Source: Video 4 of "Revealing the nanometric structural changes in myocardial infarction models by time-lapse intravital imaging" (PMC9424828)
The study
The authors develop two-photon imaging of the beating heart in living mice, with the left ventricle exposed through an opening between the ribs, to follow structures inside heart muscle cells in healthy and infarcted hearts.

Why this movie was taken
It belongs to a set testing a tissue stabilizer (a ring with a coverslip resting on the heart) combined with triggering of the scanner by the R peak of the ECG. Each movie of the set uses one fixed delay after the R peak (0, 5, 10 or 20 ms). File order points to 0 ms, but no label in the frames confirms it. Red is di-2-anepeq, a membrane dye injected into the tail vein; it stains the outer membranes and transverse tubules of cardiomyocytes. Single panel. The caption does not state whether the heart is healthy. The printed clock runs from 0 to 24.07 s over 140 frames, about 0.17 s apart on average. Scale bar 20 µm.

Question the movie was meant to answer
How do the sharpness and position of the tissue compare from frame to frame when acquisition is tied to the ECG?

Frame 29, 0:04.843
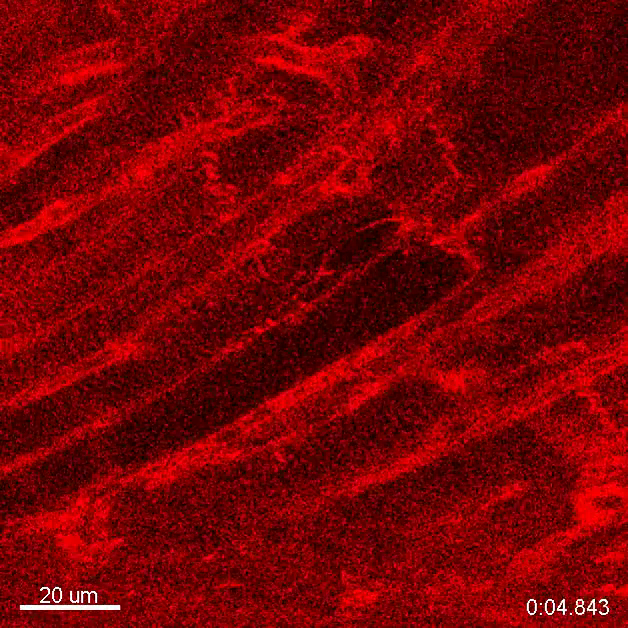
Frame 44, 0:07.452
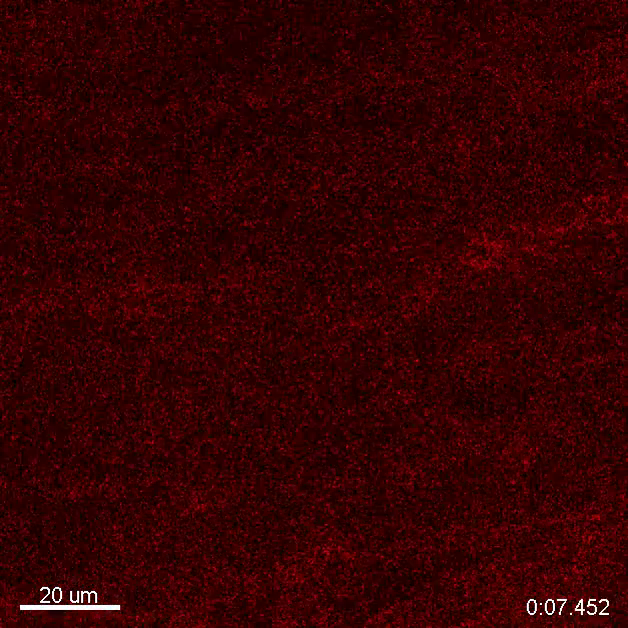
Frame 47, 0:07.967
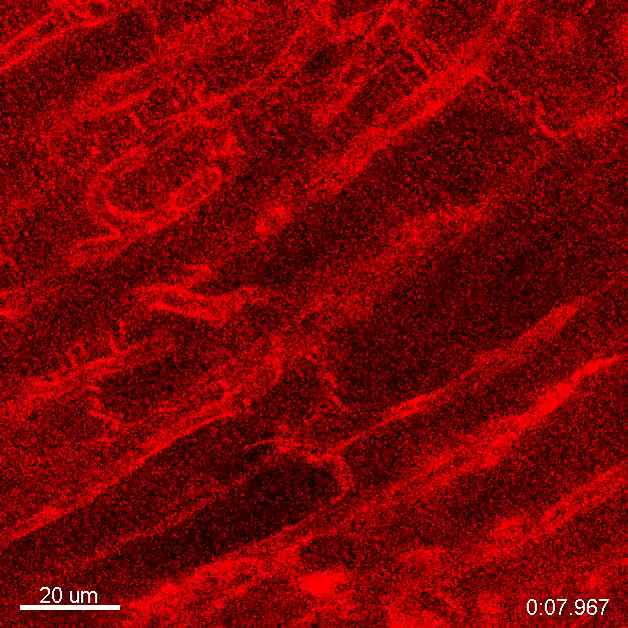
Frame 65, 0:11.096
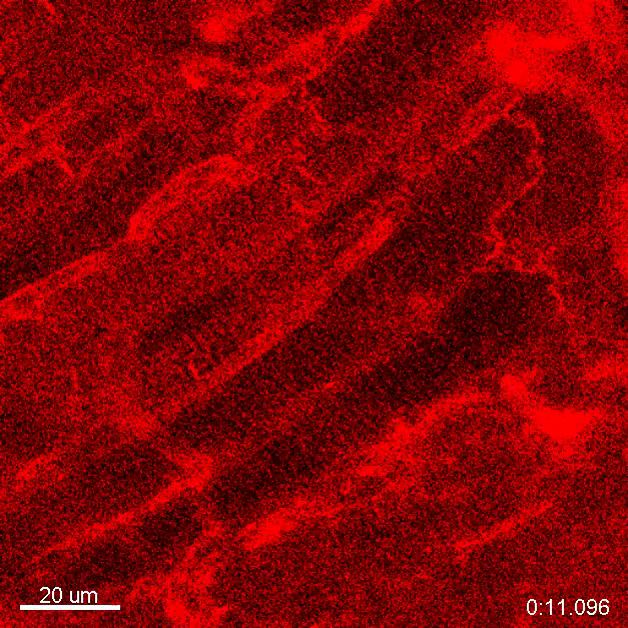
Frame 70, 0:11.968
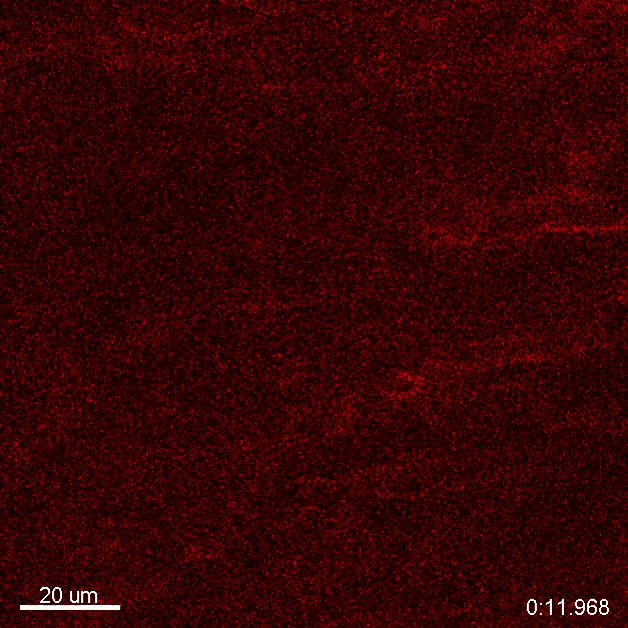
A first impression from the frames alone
Border losses follow every third trigger for seconds and then jump phase, suggesting near 3:1 coupling between triggers and breathing with phase slips. Seen: partial losses fall on frames 24 and 36, then 58, 61 and 67, then 81, 84, 90 and 93, and the streaked frame 96 continues the last series. Within each run the spacing is a multiple of three frames. The position in the three-frame count changes between runs, and the change between the last two runs spans the third complete loss. The later loss gap of 26 frames is one short of nine groups of three. Inference: breathing near three triggers per cycle would produce apparent locking and occasional slips. Breathing phase alone should affect about one frame in three, yet complete loss covers two or three consecutive frames, so another factor is needed. Frames 56, 68, 130 and 137 show that the pattern is not strict.

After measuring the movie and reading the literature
Heartbeat-timed heart images still swing with breathing
In four of four heartbeat-timed movies a mouse heart still swings about twice a second, matching the stated ventilator rate, so pictures three frames apart look alike, and separate jolts every 4.4 to 6.1 seconds, of untested cause, black out the picture.

Three limits come first. Neither airway pressure nor ECG accompanies these movies, so what drives the movements is inferred. I did not formally compare a steady breathing clock with one that resets at each blackout. Supplementary Figs S3 and S4, which show this experiment, were read only as legends.

The reader saw partial border losses three frames apart and proposed near 3:1 coupling between triggers and breathing, with phase slips at the blackouts. The three-frame rhythm is real. Tracked junctions three frames apart differ by a median of 13 px, against about 50 px at one or two frames. One sinusoid over 24 s peaks at 2.000 Hz and explains 71% of sideways movement; shuffled data reached 24% at most. All three sister movies swing at 1.99-2.00 Hz, so the count is four of four. The supplement gives 120 breaths per minute, or 2 Hz, for surgery. Residual ventilator motion of roughly 18 µm peak to peak is therefore the likely source. The rhythm is clear sideways but weak or absent vertically and in brightness.

Slips are not confirmed. At 2.000 Hz, six of six runs share phases of 107-137°, and the pattern should drift 14° every three frames, which explains the changing frame class. Yet a fit with free phases does better at 1.954 Hz (R2 0.80), so modest resets at blackouts remain possible, about 15%. Trigger intervals carry almost no breathing signal in four of four movies, which argues against coupling.

The nine listed partial losses cluster in phase (p 0.0008). With all fourteen the result weakens to p 0.02, and an automatic texture measure finds none. That part rests on selection by eye.

Blackouts are a separate phenomenon: 19 events in four movies, gaps of 4.4-6.1 s. Only Video7 separates them from the drift: there drift is far too slow, yet three of three gaps are 4.4-5.2 s. In the main movie, Video5 and Video6 the drift time lies near the gaps and cannot decide. Noise bursts in the ECG of Supplementary Fig. S2 suggest gasping, but they were judged by eye and are not matched to the movies. A ventilator sigh is not excluded.

The passages I read report neither pattern and call the frames free of significant shifting. The principle is known: PMC6079295 chose its ventilation rate partly to avoid heart-rate harmonics, and PMC4428079 asks for combined gating. What remains is a technical caveat for these four movies.

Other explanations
A. Near-locking with phase slips or resets at complete losses (about 15%): for, free fit R2 0.80 at 1.954 Hz; against, 6 of 6 runs fall in 107-137° at 2.000 Hz with little loss of fit against free phases at that rate, and the mean ratio is 2.89. 
B. Complete losses are the drift of breathing through the triggers (about 7%): for, in the main movie gaps of 26 frames equal nine breaths, and dark frames 44, 70, 96, 122 fall at 203-215°; Video5 and 6 also have drift times (4.7, 4.8 s) near their gaps, so they do not separate the two. Against, the decisive case is one movie only: Video7 drifts in about 280 s yet has gaps of 5.2, 4.7, 4.4 s (3 of 3 gaps); main-movie frames 47, 21, 73, 99, 125 at similar phase are not dark. The 280 s figure depends on a very small difference and only its being long is safe. 
C. Ventilator sigh or periodic deep breath (about 20%): not excluded; uneven gaps (4.4-6.1 s, 15 gaps) speak mildly against. 
D. Missed or spurious triggers (about 5%): clock intervals stay 0.14-0.20 s in 4 of 4 movies; S2 does show irregular imaging windows. 
E. Other body movement or slip of the stabiliser (about 8% for complete losses): untested. 
F. Selection of partial losses by eye: remains a moderate concern, since the automatic measure does not confirm the clustering.

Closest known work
Nearest: PMC6079295 (opened): ventilated open-chest mouse heart under a stabiliser, images sorted by cardiac and respiratory phase; ventilation set to 95/min partly "to avoid harmonics of the heart rate". Same: ventilator displacement and the near-harmonic problem. Differs: free-running frames. 
PMC4428079 (opened): cardiac and respiratory gating should be combined with a stabiliser. Same principle; no three-frame pattern in the passages read. 
PMC6230988 (opened): breathing aliased by sampling interval in rat fMRI. Same logic; other organ and method. 
PMC6207786 and PMC7187339: search listing only, not opened. 
Left as new: only the numbers for these four movies and the dropout intervals; no new principle.

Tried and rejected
Brightness as a breathing signal: mostly no significant peak. Automatic texture ratio for partial losses: no significant phase clustering. Frame-modulo-3 on all 14 partial losses: 7/4/3. Free-phase fit: better R2 (0.80 at 1.954 Hz) and set aside for the simpler 2.000 Hz clock without a formal model comparison. Breathing modulation of trigger interval: negligible. First tracking script for other movies returned no output, replaced by a check. Searches for gasping under ventilation found no match. All 40 calls were used before this revision, so no further test could be run.

